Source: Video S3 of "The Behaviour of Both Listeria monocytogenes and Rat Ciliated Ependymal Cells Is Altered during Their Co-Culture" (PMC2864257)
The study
The authors grow ciliated ependymal cells, the cells that line the brain ventricles, from newborn Wistar rat brains for about two weeks. They add Listeria monocytogenes strains (final 1×10^8 cfu/ml, 37°C) and examine the cilia and the bacteria by high-speed video.

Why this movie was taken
It shows cells incubated for two hours with the wild-type strain EGDe. Other movies show uninfected cells, another wild-type strain and a later time with EGDe. This is a single greyscale transmitted-light view with no fluorescent marker, taken with a 32x objective. Recording was at 500 frames per second and playback is slowed; whether all recorded frames are kept in the 131-frame file is not stated. No clock or scale bar is visible in the first and last frames. A dotted white arrow is overlaid at lower right in the last frame; its target is not explained. Beat frequency means beats per second; beat amplitude means the distance travelled by a cilium tip.

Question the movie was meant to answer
After two hours of co-culture, how are the bacteria arranged, and how do the bacteria and cilia move?

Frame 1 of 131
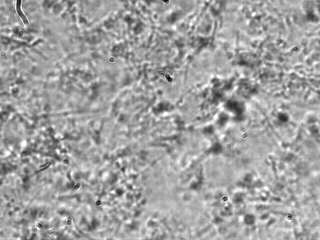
Cultured rat ependymal cells make up the layer here. In the brain these cells line the ventricles, and each carries a tuft of motile cilia. Dynein motors slide the microtubule doublets of each cilium's axoneme using ATP, bending it tens of times a second so that the tufts move cerebrospinal fluid along the wall. Listeria monocytogenes is a short rod, about 1–2 µm long, that causes meningitis and secretes the pore-forming toxin listeriolysin O. Listeria represses its flagellar genes at 37°C and becomes non-motile (PMC3150276), so bacteria could be moved mainly by ciliary flow or Brownian motion, although flagella made before warming may persist. The experiment asks whether, after two hours together, bacteria lie singly or in groups, drift free or stick to cilia, and whether the cilia still beat normally.

The cell layer is still in place, its granular surface crossed by fine lines that may be cell edges, processes or cilia. The small, very sharp rings and dark-centred spots scattered over it look like bacteria at first, but they are crisper than the cells around them and are more probably dust in the optics. Any real bacteria are more likely among the softer beads and short rods within the granular patches, where they cannot be told from cilia or vesicles. There is no obvious large bacterial mass, and the dark clumps near the centre look more like cell material. Beating or swimming cannot be judged from one frame.

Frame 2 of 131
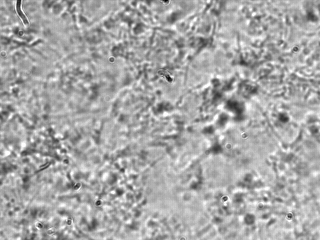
Something is moving at or just above the ependymal surface, most likely beating cilia and the bacteria and fluid they stir. Between these two frames the texture changes most in the granular patches to the right of the dark clumps, but patches above, left of and below them change too, while the smooth gap barely does. The dark clumps hardly shift, so the cell layer is not sliding as a whole. Above the clumps, a thin upright line rising from a fixed dark base becomes more distinct; a cilium rooted in its cell and seen side-on would look like this.

If the frames are 2 ms apart, Brownian motion would carry a free bacterium only a few hundredths of a micrometre, whereas a beating ciliary tip can travel a micrometre or more. The change therefore fits ciliary drive better than diffusion, though longer frame spacing would weaken that argument. One step is too little to give a beat frequency or amplitude.

The sharp ringed bodies stay exactly in place amid this change, as dust in the optics would. They are poor evidence for how the bacteria are arranged.

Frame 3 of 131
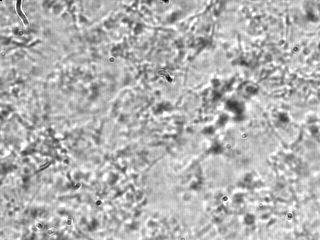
Several ependymal cells are probably beating at once over cell bodies that stay anchored. The strongest change is again in the patch to the right of the clumps, where short, roughly parallel lines are redrawn, but granular patches above the clumps and to their lower left rearrange almost as much. The smooth gap between them stays quiet. Separate ciliary tufts with non-ciliated cells or bare surface between them would give this pattern, though overlapping out-of-focus structures could add to it. The thin upright shaft above the clumps now leans slightly toward the right-hand patch while its base stays put, as a cilium in mid-stroke would.

At the near edge of the right-hand patch, a blurred dark area sharpens into a compact body with a paler centre and a curved line around it. A bacterium or cell fragment tilted or lifted into focus by ciliary flow would look like this, but so would a vesicle, and nothing shows it is attached to a cilium. If frames are 2 ms apart, a beat at 30–40 Hz would span 12–17 frames, so one step cannot show its stroke or frequency.

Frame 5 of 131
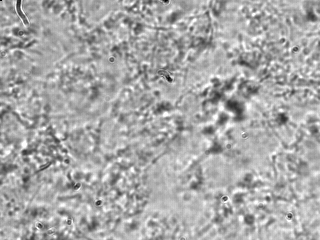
The ependymal cilia are in mid-stroke in several places at once. The shaft above the clumps has kept leaning the same way, pivoting on its fixed dark base, so it can be followed as a probable single cilium through part of a stroke. Granular patches to the left of and below the clumps also rearrange their speckle at each step, while the smooth areas between them stay quiet. The speckle may mix cilia, bacteria and vesicles.

The compact body with the paler centre beside the clumps stays distinct for one more frame, then blurs into a dark smear. It was therefore only briefly in focus, as expected if ciliary motion lifts or tilts it through the focal plane. It could still be a bacterium, a vesicle or a cell fragment.

A small dark bead also sharpens along a thin straight line left of the clumps without travelling along it, so it gives no evidence of swimming. No large bacterial cluster is evident, and the stroke seen so far is too short to give a frequency.

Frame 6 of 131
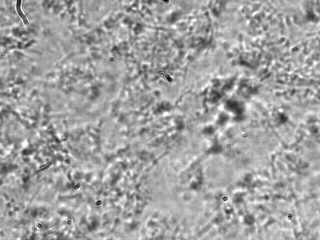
The ependymal surface keeps moving in place, with no net transport: its speckled patches rearrange again, while the dark clumps and the fine process running down from them stay anchored. This still fits local ciliary beating above fixed cell bodies. The shaft above the clumps has stopped advancing and is probably near the end of its stroke; its tip has moved by only a small fraction of its visible length.

A short, dark, slanted rod comes into view to the right of the clumps and just above them, where there was only blurred texture one frame earlier. It could be a bacterium tilted into focus or a stretch of cilium, and with no scale bar or visible approach path I cannot say which. Low on the layer, a small body under one of the fixed rings also sharpens without clearly travelling.

The smooth area below the clumps stays quiet, and no distinct body crosses it. Over this step, then, there is no sign of bacteria swimming or streaming through that area in the focal plane. Less than one beat has been seen, so frequency is still open.

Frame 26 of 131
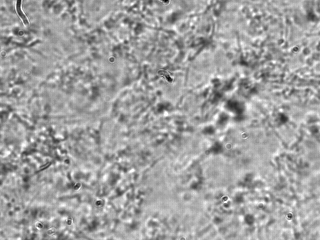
The ependymal cilia complete almost two full beats over these frames, and one can now be timed. The shaft above the clumps swings about its fixed base, reaching one extreme at frames 6 and 18 and the other near 12 and 24, so a beat takes about 12 frames. Overall brightness rises and falls every five frames, as light from a 50 Hz mains lamp would at 2 ms per frame, so recorded frames have probably all been kept. That makes the beat about 42 Hz, a little above the 36 Hz mean from high-speed video of rat ependyma at 37°C (PMC3555703).

The small bodies follow the same rhythm. The one beneath the fixed ring moves up to the ring near frame 14, away, and back up at frame 26. The slanted rod beside the clumps blurs and returns in the same place at frame 17, one beat after it first appeared. It therefore probably belongs to the tuft, as a bacterium held on a cilium or a stretch of cilium itself, and is not passing by. Thin strands above and to the left of the clumps and along the right side of the gap also change shape. No bacterial cluster builds up and no swimmer crosses the gap.

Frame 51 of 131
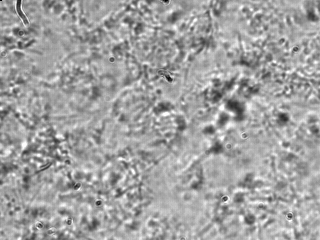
The ependymal cells are still driving a steady beat, with no sign that activity has spread, stopped or dislodged a cell. The rooted shaft above the clumps goes through about two more cycles at the same 12-frame period, roughly 42 Hz. The slanted rod beside the clumps comes back into focus at frames 29 and 41, again once per beat, which strengthens the case that it is attached.

In the patch left of the dark clumps, the speckle loosens and gathers into a beaded group about every six frames. That is half a beat, so the group probably re-forms as the shafts pass the same position on each of their two strokes; it does not mean a doubled beat frequency. A ciliary tuft seen nearly end-on would do this, although attached bacteria could add to the beading. A dark, slanted strand along the edge of this patch rocks slightly at the beat period.

The body beneath the fixed ring continues to move toward the ring and away. The smooth gap remains clear: still no bacterial cluster or evident swimmer.

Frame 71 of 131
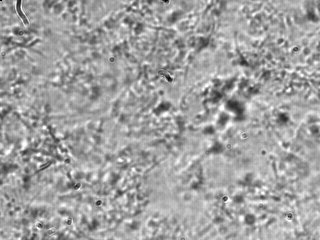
The ependymal cilia keep beating, but one is briefly different. A thin strand where the right-hand ciliated patch borders the smooth area swings only about half as far from about frame 57, losing the part of the sweep that carries it away from the gap. The rooted shaft above the clumps keeps its usual swing and 12-frame period, so this is local. A load on the cilium, a change in its beat plane or a change in focus could each cause it.

At that strand's tip, a short slanted streak is visible from about frame 60, and at frame 70 a small, dark round body sharpens in the same place. This could be one short rod turning from side-on to end-on, as a bacterium would, but a vesicle moving into focus is also possible. It did not enter by crossing the smooth area, so it gives no sign of swimming.

Left of the clumps, the dark, slanted strand at the edge of the active patch is straight and clear from about frame 66 to 71. It is not newly arrived: it was there in earlier beats and rocks by a few tenths of its length or less at the beat rhythm. It could be bacteria end to end, or a bundle of cilia. No bacterial cluster has built up.

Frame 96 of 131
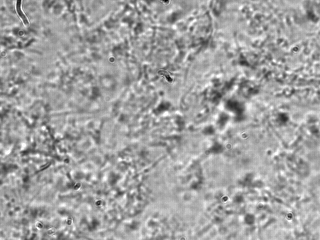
The cilia keep beating and swing the small round body to and fro beside the smooth area. It is nearest the ciliated patch at about frames 77, 87 and 97, and farthest from it between, so it makes more than two round trips, one every 10 frames or so (48–50 Hz). Each swing covers about one to two of its own widths, in step with the thin strand next to it. Ciliary drive, through fluid or a loose tether, explains this far better than directed swimming. The body could be a single bacterium or a vesicle; its outer turning point moves slightly farther from the patch with each beat, so it is not rigidly held.

That neighbouring strand, which had been swinging only about half as far as before, regains its full sweep from about frame 85. The shallow beating was therefore temporary.

The strand left of the clumps stays attached to its tuft and continues to rock gently with the beat. Above the clumps, the leaning shaft swings about its fixed base without interruption, so its fading in single frames is only part of each cycle. The cells remain anchored, and no bacterial cluster has built up.

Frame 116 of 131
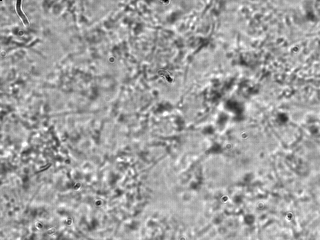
The ependymal cells are still beating their cilia, and the small round body still swings with them beside the smooth area. It is nearest its ciliated patch at frames 97 and 108 and farthest at about 102 and 113, so it completes nearly two more cycles and is on its way back at frame 116. The apparent pause a few frames earlier is just the turn at the end of a swing. The strand at the patch's edge swings in step with it, which strengthens the case for ciliary drive over directed swimming. The body also creeps a little farther out along the gap and loses contrast, as a loosely held or free particle leaving the focal plane would; it could still be a bacterium or a vesicle.

The dark strand left of the clumps keeps rocking slightly at the beat rhythm beside its beaded tuft. It is thus probably carried by the tuft, either as bacteria adhering to it or as cilia themselves, and is not a motionless cilium.

The cell layer remains anchored, and no growing bacterial cluster is evident. The rooted shaft above the clumps still beats at about 42 Hz, so two hours with EGDe has not stopped or obviously slowed it.

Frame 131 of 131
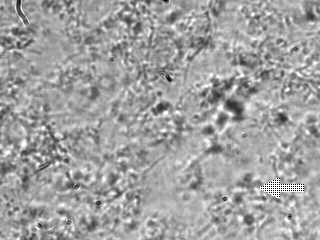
The ependymal cilia keep beating to the end, with their cells still anchored. In the patch bordering the smooth area, a thin upright strand gives way to speckle and then returns, as expected of a shaft sweeping through focus and back. The small round body beside it keeps the same rhythm, turning at about frames 118, 124 and 129, although it is fainter and has crept about two of its own widths from where it first appeared. It stays near the patch, which fits ciliary rocking or a loose tether better than sustained swimming.

The strand left of the clumps still rocks gently with its beaded tuft, so bacteria or cilia moving together remain the best readings. An arrow added from frame 117 points right, briefly up, then left. The study's other recordings, including the uninfected one, carry the same arrow in the same place, so it does not pick out a bacterium or cilium here; it may indicate stroke direction, but that is a guess.

No large sheet or growing cluster has formed. The convincing candidates for bacteria are a few short rods and beads that move in time with the tufts. Beat frequency holds steady; whether EGDe changed amplitude needs a scale and repeated comparison with uninfected cells.

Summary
Ependymal cells stay anchored while dynein bends their cilia, moving fluid and small bodies above the layer. Separate patches across the whole field are active from the first frames to the last, with quiet areas between them. Brightness cycles every five frames, as light from a 50 Hz mains lamp would at 2 ms per frame, so all recorded frames are probably kept and the movie lasts about 0.26 s. A rooted shaft above the dark clumps repeats its swing every 12 frames (about 42 Hz), completing about 11 beats. Other tufts take 10–12 frames (about 42–49 Hz), and the body beneath the fixed ring keeps a similar rhythm.

A slanted rod beside the clumps returns to focus in the same place about once per beat over frames 6–66. From frame 70 a small round body swings in step with a neighbouring strand, about once every 10–11 frames, while creeping about two body widths by the end. A dark strand left of the clumps rocks slightly at the beat period throughout. No growing cluster, cell loss or arrest of beating is evident.

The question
Partly answered. The best candidates for bacteria are short rods and small beads within or beside the ciliary tufts, and they move at the cilia's rhythm; ciliary drive or attachment explains this better than swimming, and I saw no clear swimmer. The sharp fixed rings should not be counted as bacteria: they never move, and similar rings sit at the same places in two other recordings, as dust in the optics would. Some coarse beading in the tufts may be small attached groups, since the uninfected tufts look finer. The field lacks the extensive beaded cover seen in the two three-hour infected recordings. Bacterial identity is unconfirmed.

The cilia are not slowed relative to the one control recording, which reads roughly 27–36 Hz by the same measure over fewer frames. That difference should not be read as an effect of EGDe, because temperature is not reported and each condition has one recording. Amplitude cannot be compared without a scale and individual cilia followed in controls.

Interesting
1. One strand at the edge of the smooth area swings about half as far over roughly frames 57–84, then recovers, while the rooted shaft elsewhere does not change. The round body comes into focus at this strand's tip during that time. A bacterium briefly loading a cilium could do this, but so could a tilt of the beat plane or of focus. I am fairly confident of the reduced swing, not of its cause. Fluorescent EGDe with labelled cilia, followed over many beats, would test it.

2. The body beneath the ring keeps its rhythm, but its turning point lies farther from the ring late in the movie than around frames 27–50, and the round body also creeps outward as it swings. Loosely tethered bacteria slipping along cilia would do this; vesicles in a changing flow might too. Tracking labelled bacteria relative to ciliary tips would separate these.

3. Beating persists despite two hours with a strain that can make listeriolysin O. Cells may tolerate this exposure, or toxin effects may come later. Persistence is clear here, tolerance speculative. Timed comparison with uninfected and *hly*-deletion cultures, plus a membrane-integrity dye, would test it.

